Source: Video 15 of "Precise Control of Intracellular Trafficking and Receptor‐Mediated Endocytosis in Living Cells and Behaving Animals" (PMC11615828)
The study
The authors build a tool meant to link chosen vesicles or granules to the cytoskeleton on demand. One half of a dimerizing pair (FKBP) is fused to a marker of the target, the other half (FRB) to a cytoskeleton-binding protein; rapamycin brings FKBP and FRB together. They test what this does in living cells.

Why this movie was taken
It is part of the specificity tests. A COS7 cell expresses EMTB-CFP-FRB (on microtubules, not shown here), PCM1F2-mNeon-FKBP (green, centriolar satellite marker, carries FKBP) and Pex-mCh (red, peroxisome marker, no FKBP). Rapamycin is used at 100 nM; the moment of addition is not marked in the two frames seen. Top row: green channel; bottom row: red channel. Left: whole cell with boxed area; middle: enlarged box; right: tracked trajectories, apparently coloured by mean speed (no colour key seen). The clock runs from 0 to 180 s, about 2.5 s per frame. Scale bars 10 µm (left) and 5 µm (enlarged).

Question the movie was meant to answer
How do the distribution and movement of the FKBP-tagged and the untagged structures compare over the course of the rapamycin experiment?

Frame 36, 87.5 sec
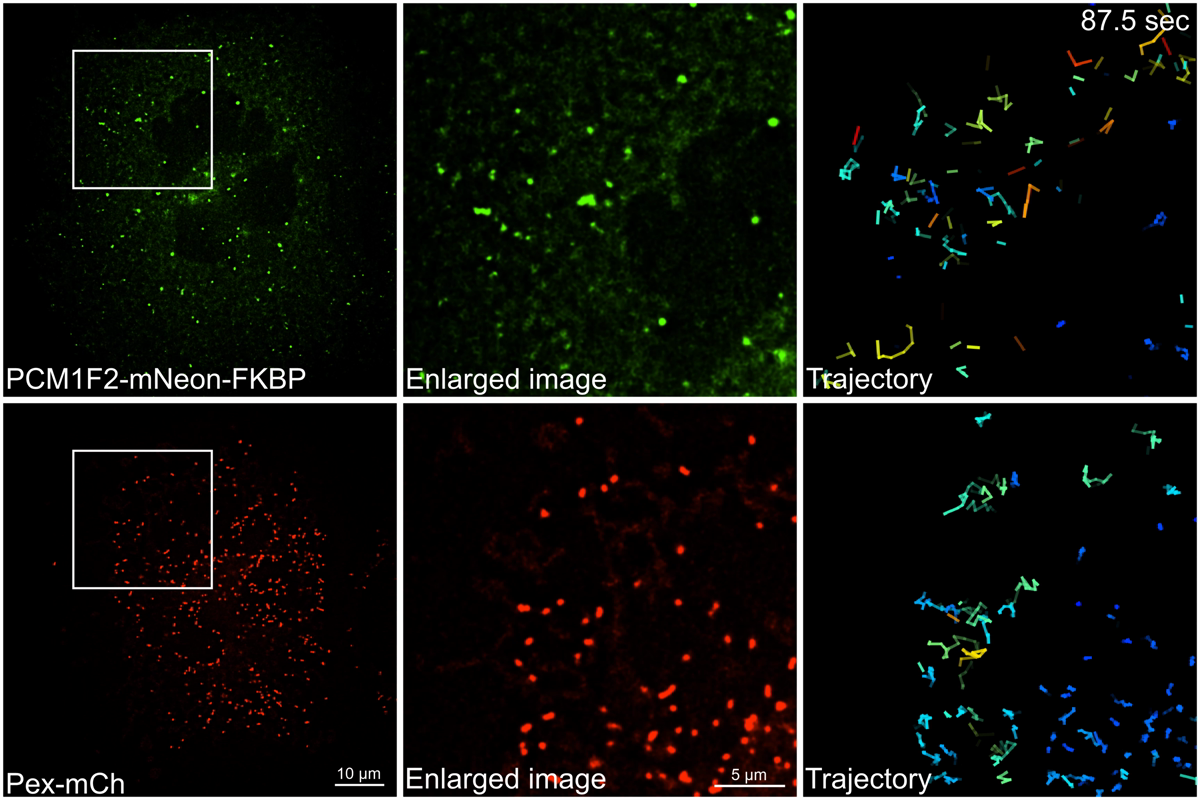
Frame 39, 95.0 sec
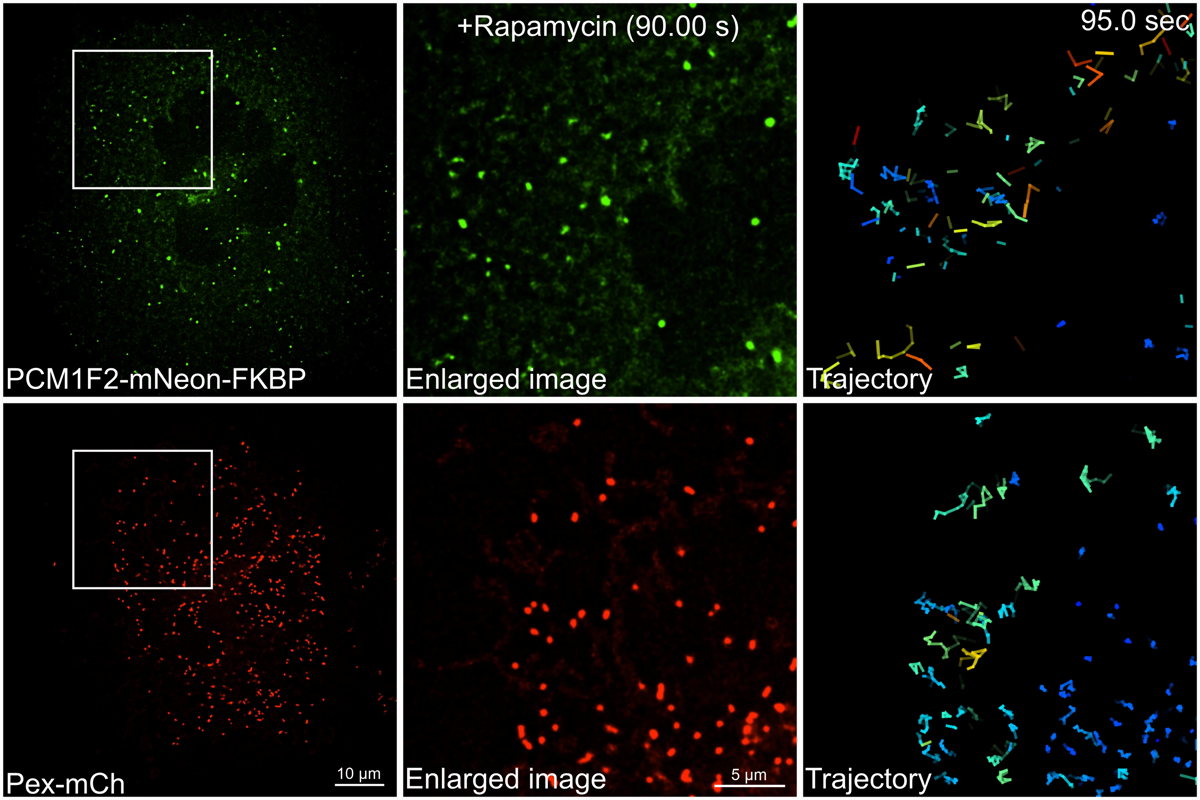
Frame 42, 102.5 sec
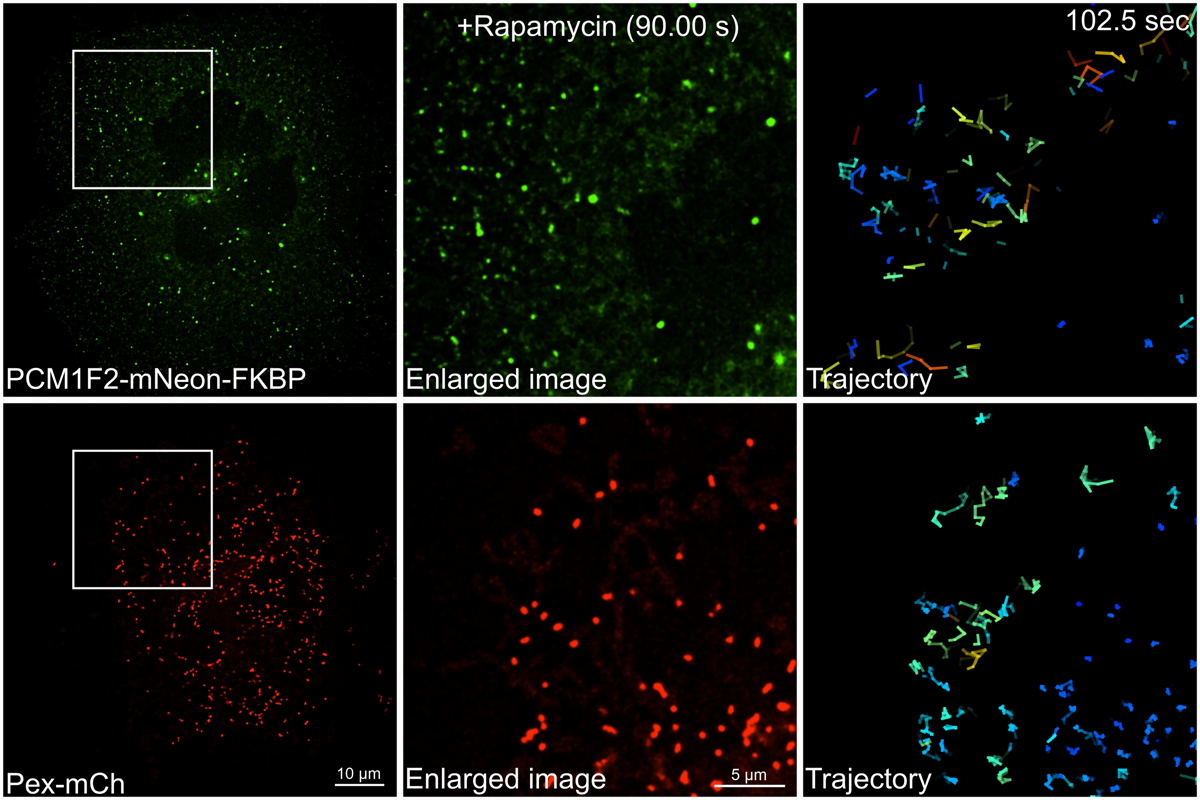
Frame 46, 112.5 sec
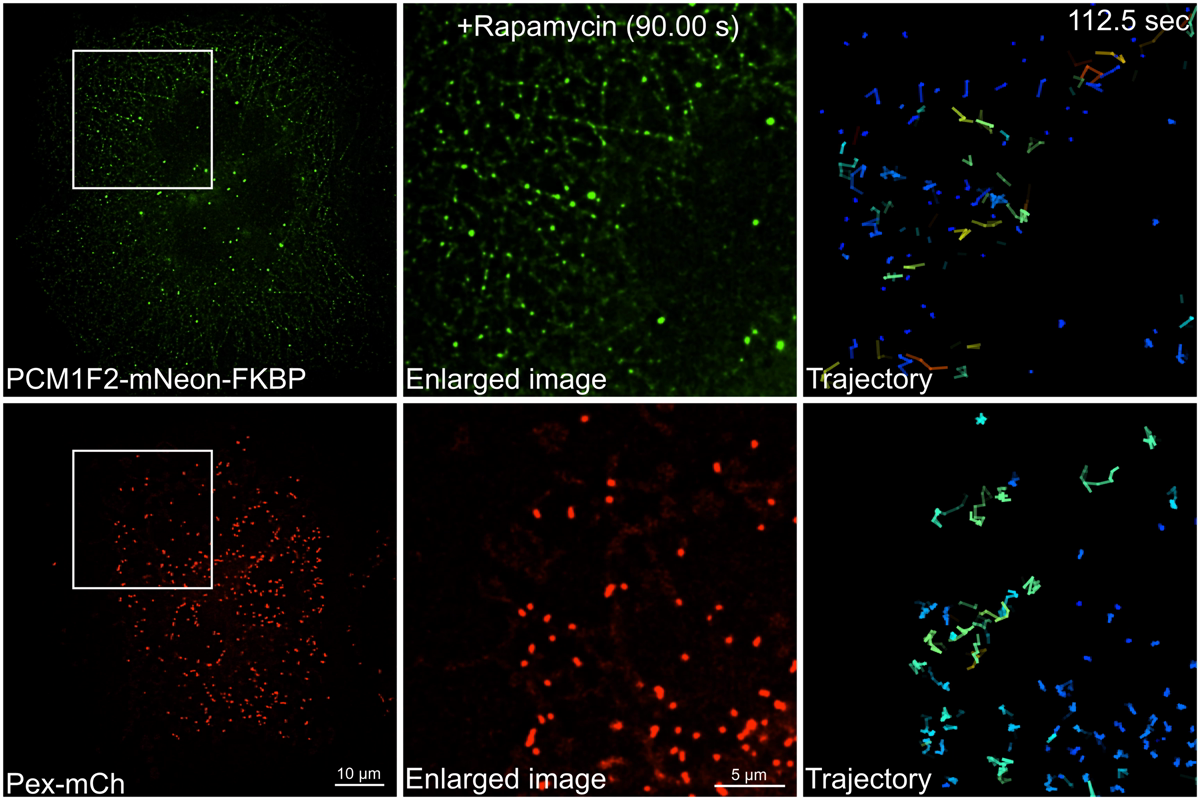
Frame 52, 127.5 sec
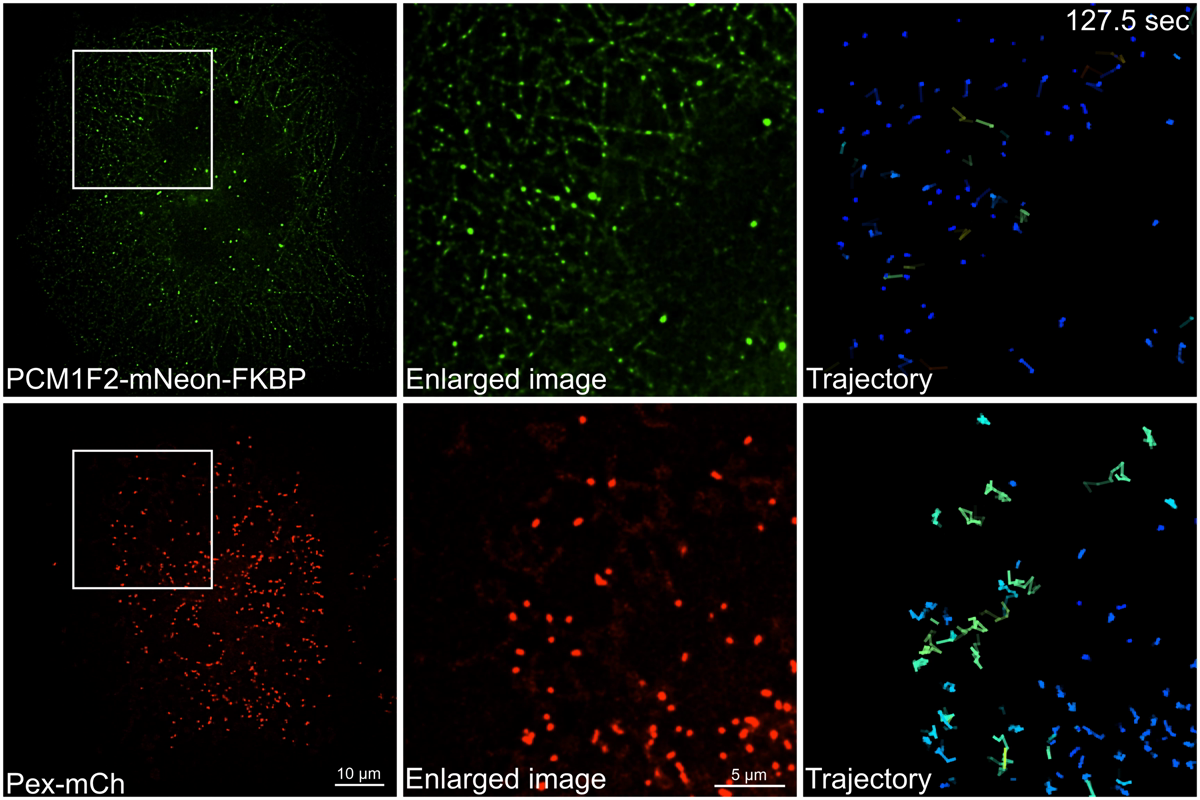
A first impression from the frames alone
The tether captures dispersed PCM1F2 as well as satellites, so a network of PCM1F2 filaments appears as the haze clears. Seen: from about 102.5 to 112.5 s the diffuse PCM1F2 haze fades, and beads plus fainter signal between them appear on radiating lines. The notes measured roughly twice as many distinct granules, with constant total signal. Inference: FKBP-tagged protein below granule size is pulled onto EMTB-coated microtubules. The tool would then change how satellite protein divides between soluble and bound pools, as well as stopping granules. This matters for interpreting any phenotype as loss of motility alone.

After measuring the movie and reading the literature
Satellite tether also captures dispersed marker protein
In two of three cells examined, linking a tagged satellite protein to microtubules did more than stop its visible granules: within seconds part of its hazy background gathered into extra beads and faint lines, although whether that haze was single molecules or tiny moving granules is not known.

In 2 of 3 PCM1F2 cells, rapamycin tethering moved part of the marker's haze into beads and faint lines. Two tests are missing: the lines were not registered with EMTB in this cell, and nothing separates single molecules from tiny granules. One measure went against the reading: in a strip of the small whole-cell panel the share of signal in the brightest pixels fell, from 0.29 to 0.25, though lines are visible there by eye. The measured claim is therefore limited to the enlarged region.

There, 10-12 s after the 90 s rapamycin label, granule count rises from about 140 to 225, or 57 to 138 at a stricter threshold, while mean signal stays at 15.2. The share in bright objects goes from about 0.31 to 0.49, and signal outside them falls about 17%. Motion stops in the same frames: frame-to-frame correlation goes from about 0.1 to 0.9. Peroxisomes keep their sharpness, position and motion, which argues against focus, drift or bleaching. Projections of 36 pre-drug frames do not show the later pattern, so it was not simply uncovered.

Video 16, a second PCM1F2 cell, repeats the change (0.32-0.41 to 0.51), though its brightest-2% share does not rise. The Video 4 PCM1F2 cell does not: granules stop and the share stays near 0.5. It had little haze, which would fit, but one cell cannot show dependence.

Other tags support the mechanism by analogy. Granule-free FKBP-mNeon goes from no match to about 0.7 correlation with EMTB (1 cell). Rab5b becomes a network (1 cell). Three control cells, with DMSO or without FKBP, show no rise, but none carries PCM1F2.

The observation is confirmed; the interpretation is partly supported. Capture of mobile dispersed material is likely. That it was below granule size is about even odds, since many new beads are bright and a small granule blurred by movement would look the same once stopped. Effects on phenotype are untested.

The result is largely expected. The source paper reports and plots capture of cytosolic mNeon-FKBP on this anchor; for PCM1F2, Figures 1, 2 and S14 plot speed only. PCM1-FKBP has been moved by rapamycin with motors. What is left is a caution: in some cells the tool changes where the marker is as well as how it moves, and tracks after rapamycin may include newly captured or newly visible objects. Registering EMTB with PCM1F2, FCS of the haze and staining endogenous PCM1 would decide.

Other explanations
1. Small moving granules, blurred or missed, become sharp on stopping (about 45% as the larger share; very likely contributes). For: many new peaks are strong (above 80 units: 23 to 60 per frame); appearance coincides with arrest; haze is textured; bright share is threshold-based. Against as sole cause: faint signal between beads, lower signal outside objects, and the same change with granule-free mNeon-FKBP. It would still be capture of mobile material.
2. Focus or z change (about 3%). Against: red sharpness and registration steady, flat total, a second cell. Not excluded by a z-stack.
3. Deconvolution or display scaling (about 4% alone; probably exaggerates contrast). Nikon deconvolution was used. Against: no hidden pattern in pre-drug average; no rise in 3 control cells.
4. Rapamycin itself (about 2%). Against: 1 TGN38 cell without FKBP; not tested for PCM1F2.
5. CFP bleed-through (about 1%). Against: no pre-drug lines in the averaged image.
6. New PCM1F2 assembly on microtubules (about 10% contribution). Untested.
7. Cell-specific effect, e.g. high expression (likely modifies it). The negative Video 4 cell has little haze, but it is one cell in a different crop and scaling, and its mean signal fell from 14.6 to 12.5, so a dependence on haze is only suggested.

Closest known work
Nearest: PMC11615828 (source; opened): cytosolic mNeon-FKBP trapped on the same EMTB anchor in seconds. Same tether, drug and mechanism. Left as new: that a granule marker's own dispersed pool does this in 2 of 3 cells, and that the granule count rises.
PMC7326281 (opened, passages): GFP-PCM1-FKBP moved by rapamycin to Kif5b-FRB or BICD2-FRB, endogenous PCM1 following; partial in some cells; soluble PCM1 pool described in mitosis. Differs: motors rather than a static microtubule coat; no measure of interphase haze found in the passages read.
PMC3641059 (opened, passages): PICT in yeast, cytosolic protein moved to FKBP anchors by rapamycin. Same principle, other cell and anchor.
PMC5219025 (opened, passages): review; PCM1 self-oligomerises and coiled-coil truncations aggregate.
Titles and openings from searches gave no description of a dispersed satellite pool captured on microtubules; the index is partial, so this is weak evidence.

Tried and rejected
Hidden pre-drug lines by mean, maximum and SD projection: none clear of the null. Edge-to-centre wave: no ordered front; most of 25 tiles switch at frames 42-45, four outliers at 38-41. Fixed bead/line/off-line masks: partly circular, size not used. Top-10% share in a whole-cell strip: went the other way (0.29 to 0.25); the strip includes resolution and box limits, but I do not explain it away. In Video 16 the top-10% rise is small (0.36-0.38 to 0.39) and top-2% does not rise (0.155-0.159 to 0.151-0.154). Blue-green correlation in the merged Video 4 panels: channels mixed, output cut, not used. Figure registration with EMTB: figures are not available to the script. Intensity-fluctuation sizing: not attempted on deconvolved 8-bit video.

